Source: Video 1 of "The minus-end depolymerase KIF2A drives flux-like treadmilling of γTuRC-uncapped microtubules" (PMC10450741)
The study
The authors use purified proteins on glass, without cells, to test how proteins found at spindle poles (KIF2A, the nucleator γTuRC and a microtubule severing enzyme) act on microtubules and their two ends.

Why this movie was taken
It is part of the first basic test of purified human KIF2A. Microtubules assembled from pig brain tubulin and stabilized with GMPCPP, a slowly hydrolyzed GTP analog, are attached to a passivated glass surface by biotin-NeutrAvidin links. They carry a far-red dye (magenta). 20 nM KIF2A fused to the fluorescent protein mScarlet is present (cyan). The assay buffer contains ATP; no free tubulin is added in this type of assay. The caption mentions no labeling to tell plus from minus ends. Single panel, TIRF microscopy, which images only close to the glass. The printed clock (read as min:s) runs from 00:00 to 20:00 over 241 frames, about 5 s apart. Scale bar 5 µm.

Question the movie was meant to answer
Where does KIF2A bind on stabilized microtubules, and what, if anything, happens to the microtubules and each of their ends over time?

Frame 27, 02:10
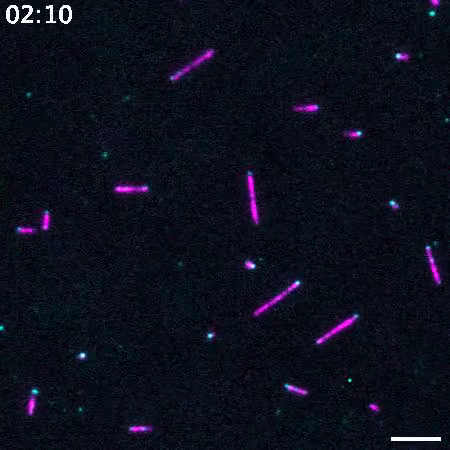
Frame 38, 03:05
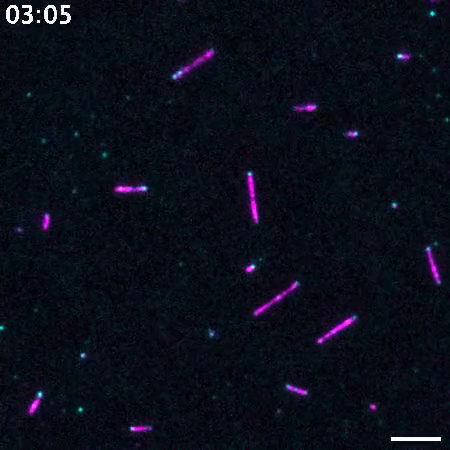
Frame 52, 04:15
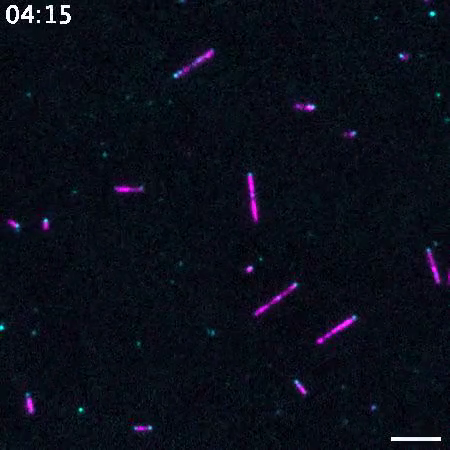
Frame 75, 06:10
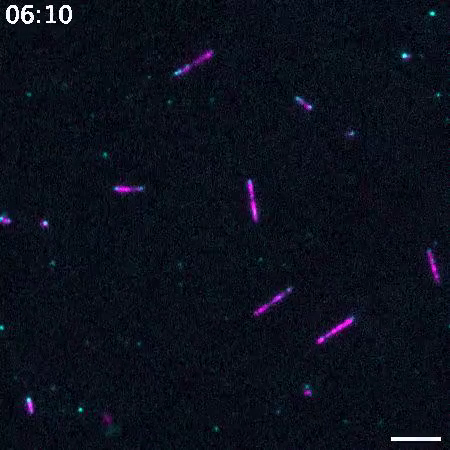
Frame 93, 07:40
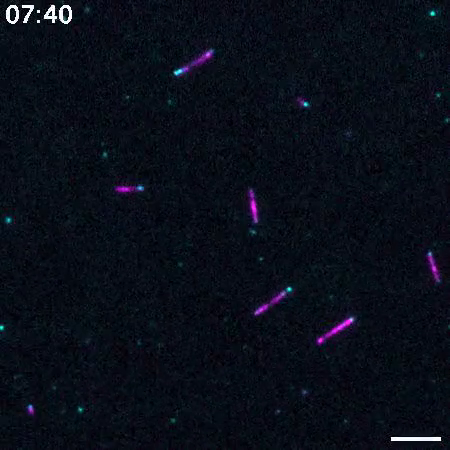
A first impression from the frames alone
The lattice behind a stalled KIF2A tip thins first and is then removed quickly. Seen: the left-of-centre filament is nearly uniform at 00:00. From about 01:40-03:05 its KIF2A-side half has weaker tubulin than the other half, and KIF2A still marks the far tip. Its length changes little from 04:15 to 07:45, and then about 1 µm goes in 150 s. The middle filament also looks dimmer near its KIF2A tip during its fast phase. Inference: a 'stall' may be a phase in which some protofilaments are stripped while others persist, and rapid shortening the collapse of an already thinned segment. Tubulin loss could then be steadier than tip position suggests, which would help explain why KIF2A brightness predicts tip speed poorly.

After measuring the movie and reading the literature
Microtubule walls fade unevenly; shrinkage pauses not explained
While KIF2A shortens these stabilized microtubules from one end, parts of the wall away from that end also lose tubulin signal, unevenly and at least as much while the end is moving as while it is paused, so this fading is real but does not account for the pauses.

What cannot be tested comes first. Only dye was imaged, there is no bleaching curve, and no measured control lacks KIF2A. So 'tubulin loss' and its cause are inferences.

The first reader saw the KIF2A-side half of one horizontal microtubule fade before it was removed, and proposed that a stall is a phase of protofilament stripping that ends in rapid collapse.

The fading is there. That half falls from 1223 to 422 units by frames 76-91. Clipping makes the filament look more even at 00:00 than it is; a dip between brighter stretches is already present. Across the six longest filaments, interior fading is uneven, strongest in D and in the reported filament H, and nearly even in A. In the four filaments where unclipped stretches with equal starting signal can be compared, the most different pair diverges in 4 of 4 (z 3.9-6.0), by a large amount only in D; H could not be tested this way. A's interior stays flat for 3.5 minutes, so steady bleaching is a poor explanation. I put uneven tubulin loss at 65%.

The mechanism gets limited support, from H alone. Over the stall its dim half still loses 5.4% of starting signal per minute, and boundary columns 7.4%, with a drop just before the tip resumes; but the other half drops then as well, and the first two thirds of the stall are nearly flat. The same half lost 12.5% per minute while the tip was moving. Elsewhere, interior fading in the slow phase is much lower in A and M, lower in E, and about equal in F and D; it is not faster in any of six. Total loss falls in the slow phase in 6 of 6. Thinned wall is not removed faster: H moves at 5.4 nm/s before and after its stall, and remaining signal does not predict transit speed at 23 positions. Tubulin loss is clearly steadier than tip position in 1 of 5 usable filaments.

Whether KIF2A causes the fading is open. Seven seeds in Videos 2 and 3, with free tubulin, fade unevenly by similar amounts except D and H, even at 2 nM KIF2A, and more KIF2A on the wall goes with more retained signal in five of six filaments. On the other side, Fig. S4A's microtubules without spastin or KIF2A show no obvious fading by eye in 5 minutes.

Pig brain GMPCPP microtubules contain holes, and kinesin-13s can break such microtubules internally. What is left as new is gradual, uneven wall fading alongside KIF2A shortening, visible but not discussed in the source kymographs. The same assay without KIF2A, imaged label-free, would decide it.

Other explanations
1. Stripping during stalls, then fast collapse (first reader). For: H keeps losing wall signal while its tip is nearly still, with a further drop just before it resumes. Against: in A the interior is flat and in M nearly flat in the slow phase; no filament of 6 fades faster in its slow phase as % of start; thinned wall is not removed faster. 10% in general, 20% for H.
2. Bleaching or focus plus clipping. For: clipping masks early contrast; A fades almost evenly; both halves of H drop at frames 76-91. Against: equal-start pairs diverge in 4 of 4 filaments, A's interior is flat for 3.5 min. 15% as full cause; certainly a contributor to the early look.
3. Part of the filament lifts out of the TIRF field. For: H pivots from about frame 98. Against: dips lie between bright stretches about 1 µm apart, too tight a bend for a stiff filament (inference). 5%.
4. Two overlapping filaments, the shorter one leaving. For: H's two-level profile. Against: gradual fading. Not excluded for H; 10%.
5. KIF2A on the shaft erodes the wall. For: KIF2A-free, spastin-free GMPCPP microtubules in Fig. S4A show no obvious fading by eye over 5 min (not quantified, exposure unknown). Against: more lattice KIF2A goes with MORE retained signal in 5 of 6 filaments (rho .23-.47; F -.24); seeds at 2 nM fade about as much as most here. Open.
6. Photodamage-driven breakup: open.

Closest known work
All opened by keyword passages unless stated.
PMC9428548 (nearest): GMPCPP microtubules break internally in about 5% of cases with MCAK and about 70% with an engineered kinesin-13. Same family and substrate. Left as new: gradual uneven fading without breaks, with KIF2A, cause untested.
PMC9788831: pig brain GMPCPP microtubules contain holes, 1.25 lattice transitions per µm; static cryo-ET, ready-made weak sites.
PMC10450741 (source): kymographs show uneven walls without comment; KIF2A speeds spastin-driven loss.
PMC5576077: gaps in GMPCPP lattice, increased by calcium; no kinesin-13.
PMC7611741: motors and photodamage destroy GDP lattice; GMPCPP microtubule amount unchanged in 15 min of gliding, which speaks against spontaneous loss being large.
PMC6035175: KIF2A-tubulin structure, curled protofilament peels at ends.
PMC13159159: buckling damage and repair, loosely related.
PMC5503940: abstract only, KIF2C-tubulin structure.

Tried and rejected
- First crops missed the filament (contact-sheet scale); corrected in a check.
- Fixed-threshold tip tracking jumped across thinned zones; replaced by KIF2A tracking, which failed late in E.
- An earlier draft's short-window, near-tip comparison (A x22, E x52 as 'not fading') and a retention range pooled across filaments were dropped for the within-filament bins of a check.
- An earlier draft said V1 fading is clearly stronger than in V2/V3, and that no KIF2A-free picture exists; checks corrected both.
- Earlier H stall intervals treated frames as independent; a check uses block resampling and several column choices.
- No link found: interior loss v tip speed by window, rho .35, .19, -.05, .11, .82 (F), -.07 (F is for a positive link, fading faster when the tip moves); thinning v transit speed, M rho .93 (fuller wall goes faster, n=6), A -.22, D 0.
- 'Tubulin loss steadier than tip': CV tip/tubulin A .66/.46, M .66/.65, D .53/.86, F .42/.71, H .64/.78: clearly steadier in 1 of 5 usable filaments.
- KIF2A tip signal in H is lower in the stall (307-340 v 396-460), against the reader's remark that it predicts speed poorly; speed v signal elsewhere is mixed.

